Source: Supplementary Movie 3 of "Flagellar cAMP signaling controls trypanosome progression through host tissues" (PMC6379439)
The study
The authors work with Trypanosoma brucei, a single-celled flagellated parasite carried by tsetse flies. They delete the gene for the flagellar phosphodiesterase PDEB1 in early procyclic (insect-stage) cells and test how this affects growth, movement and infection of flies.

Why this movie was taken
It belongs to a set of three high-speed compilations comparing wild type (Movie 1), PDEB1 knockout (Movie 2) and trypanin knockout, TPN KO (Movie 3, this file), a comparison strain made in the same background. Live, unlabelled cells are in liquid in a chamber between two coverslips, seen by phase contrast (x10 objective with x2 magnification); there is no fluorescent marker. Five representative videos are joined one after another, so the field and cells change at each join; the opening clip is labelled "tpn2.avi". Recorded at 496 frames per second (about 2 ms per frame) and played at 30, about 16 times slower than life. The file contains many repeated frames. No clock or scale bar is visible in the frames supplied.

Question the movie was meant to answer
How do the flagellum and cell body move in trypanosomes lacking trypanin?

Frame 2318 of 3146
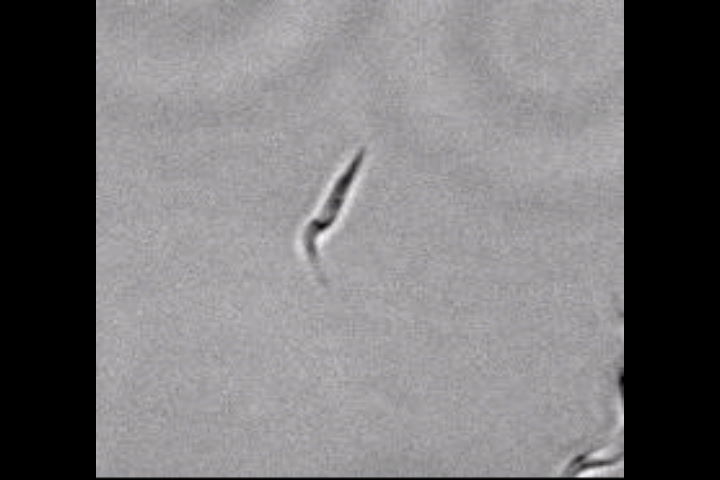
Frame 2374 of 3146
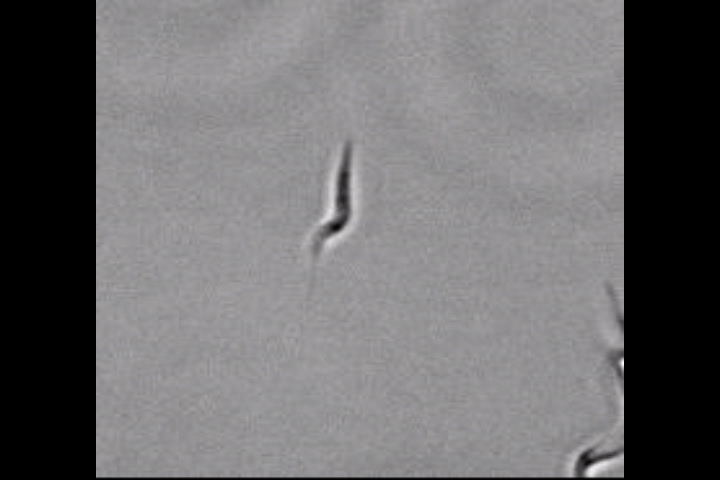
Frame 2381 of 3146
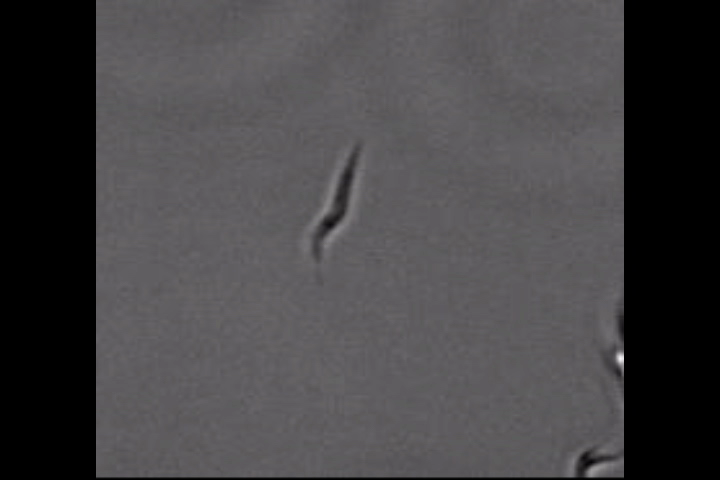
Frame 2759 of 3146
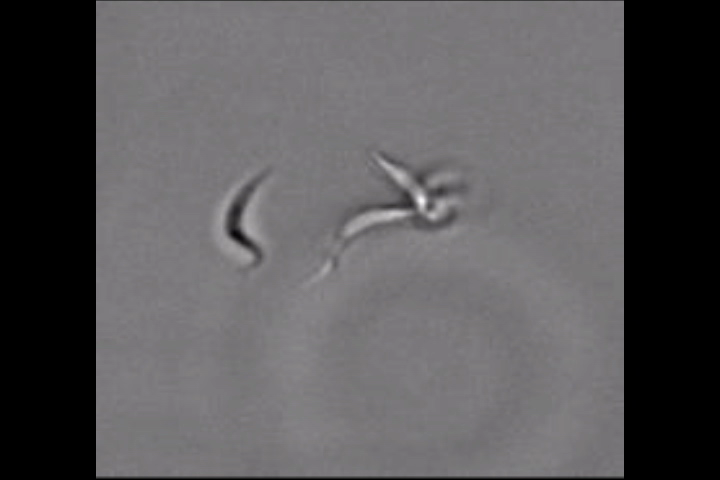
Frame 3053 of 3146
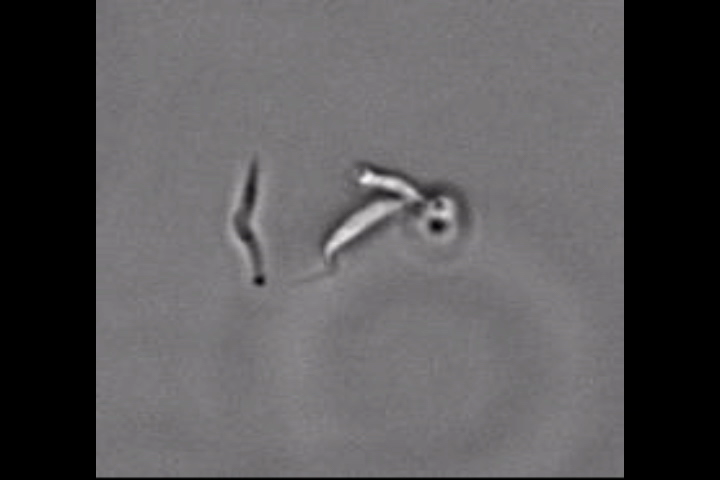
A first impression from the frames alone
The flagellar tip keeps beating while a bend stands still in the body for many beats. In both cells the body bend keeps its side and almost its place while the flagellar end hooks, straightens, flicks across and turns end-on. The tpn6 bend opens and deepens but does not run backward. Bends normally travel, so a standing bend beside an active tip suggests two stretches of one axoneme that are nearly uncoupled. The notes say tumbling wild-type procyclics also lock the proximal flagellum while the distal half beats, so the mutant may be held in a state that wild type enters briefly. That link is inference. Body roll or stiffness could mimic part of it.

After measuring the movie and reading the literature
Body stays bent while flagellar tip keeps beating
In two trypanosomes lacking trypanin, a bend stood still in the body for about half a second or more while the flagellar tip kept moving, but two of four measured normal cells also held a bend for 0.2 to 0.3 seconds, so the state is not special to the mutant.

A trypanosome normally swims by sending bends from the flagellar tip back along its attached body. The question was whether, without trypanin, a bend stays put in the body while the tip goes on beating.

It does in both cells named, 2 of the 3 knockout cells whose kymographs could be used. What is missing should come first: no add-back, no 3D view, no population of dwell times, and I did not measure the distal wave direction during the wild-type lock. Cause and mechanism are therefore untested.

Repeated frames are confined to the title card at our sampling. I traced centrelines from the posterior end and plotted curvature against position and time. In tpn6 the bend near 82 px kept one sign in all 50 sampled frames of 2755-3050 and drifted -12 px/s over 774 ms, while the tip made about seven cycles in 605 ms. In tpn5 one sign was held for 484 ms, but the bend later crept rearward. The same tracing sees tip-to-base travelling bends in wild-type swimmers.

The contrast with wild type does not hold. Two of four usable wild-type cells show the posture: clip 3 for about 0.3 s, then travelling waves resume, and clip 4 until the clip ends. The one usable PDEB1 knockout cell does not. These counts do not separate the strains.

Walker and Wheeler had already shown that most tumbling wild-type procyclics lock the proximal flagellum in a curve while the distal part beats. N-DRC mutants are said to tumble rather continuously, and LC2 knockdown lengthens reversed beating. A mutant resting in this kind of state is the best reading, about 55%; that trypanin loss prolongs it is inference, about 45%.

Several results speak against simple identity. The mutant bend lies farther forward than the wild-type one (82-83 against about 42-55 px). Distal curvature in tpn6 weakly runs tip-to-base, the opposite of published locks, while tpn5 gives no direction. Body and distal fluctuations in tpn6 correlate over 16-24 px but not over 30 px, so 'nearly uncoupled' is undecided. Roll contributes: tpn6 changes projected side before the window. A hinge where the stiff body thins remains the main rival.

The source paper says TPN KO cells lack the normal waveform and shows three stills; I found no standing bend measured there. Verdict: real, but a new case of a known kind. The deciding test is 3D recording of wild type, knockout and add-back with a labelled axoneme, counting lock duration and distal wave direction.

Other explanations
1. Passive hinge or stiff shape where the thick body thins; about 25%. For: same place in both mutant cells (82-83 px) and waves fade there. Against: tpn6 bend angle changes 37 to 75 to 22 deg; tpn5 has no steady bend of this sign before about 2270 and the bend later creeps rearward. Stiffness itself untested.
2. Projection of a rolling curved cell; about 12% as the main cause, likely a contributor. For: tpn6 changes projected side through a straight-looking view with shorter traced length (134-137 versus 150-166 px). Against: a continuously rolling helix would not hold one sign for 774 ms. Roll cannot be excluded in 2D.
3. Surface contact or adhesion; about 5%; untestable here.
4. Tracing or repeated-frame artefact; under 5%. Repeats only in the title card, overlays follow the body, the bend is visible by eye, and the tracer sees travelling bends in WT.

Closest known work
Nearest: PMC6737910 (opened), Walker & Wheeler 2019. Same: proximal flagellum locks the body in a curve while only the distal half beats, procyclic T. brucei. Differs: wild type, 3D, ~100 ms scale, beat from middle to tip. Left as new: the same kind of posture in two trypanin-knockout cells, with longer individual episodes (0.48 and 0.77 s) not shown to differ statistically.
PMC9536576 (opened): LC2 knockdown increases static curvature and reversed-beat dwell (0.21 to 0.40 s) in mostly detached flagella; says N-DRC mutants tumble rather continuously. Differs: gene and detached flagellum.
PMC8777028 (opened): T. cruzi trypanin knockout, motility and tumbling measured; cites Hutchings 2002 for uncoordinated beat and tumbling in T. brucei trypanin RNAi (Hutchings not opened).
PMC1579245 (opened): bloodstream trypanin RNAi; procyclic beat misregulation cited; no standing bend in passages read.

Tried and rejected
Repeated frames as cause: rejected. Bend absent in wild type: rejected, 2 of 4 WT cells have one. Tip frequency in tpn5: abandoned, traces truncated. Wave direction in tpn5: inconsistent lags. Tracks of tpn4, tpn2, tpn3 top, wt2 right, wt1 right, pde1 and pde3: too poor to score. Longest same-sign run as a test for standing bends: not specific, since slowly travelling bends count too (WT1, 333 ms); the peak-position fit over 50-115 px in WT3 (SD 19.6 px) and WT1 mixed several bends and is not used for WT dwell. Not run: WT-lock wave direction, add-back comparison, 3D.

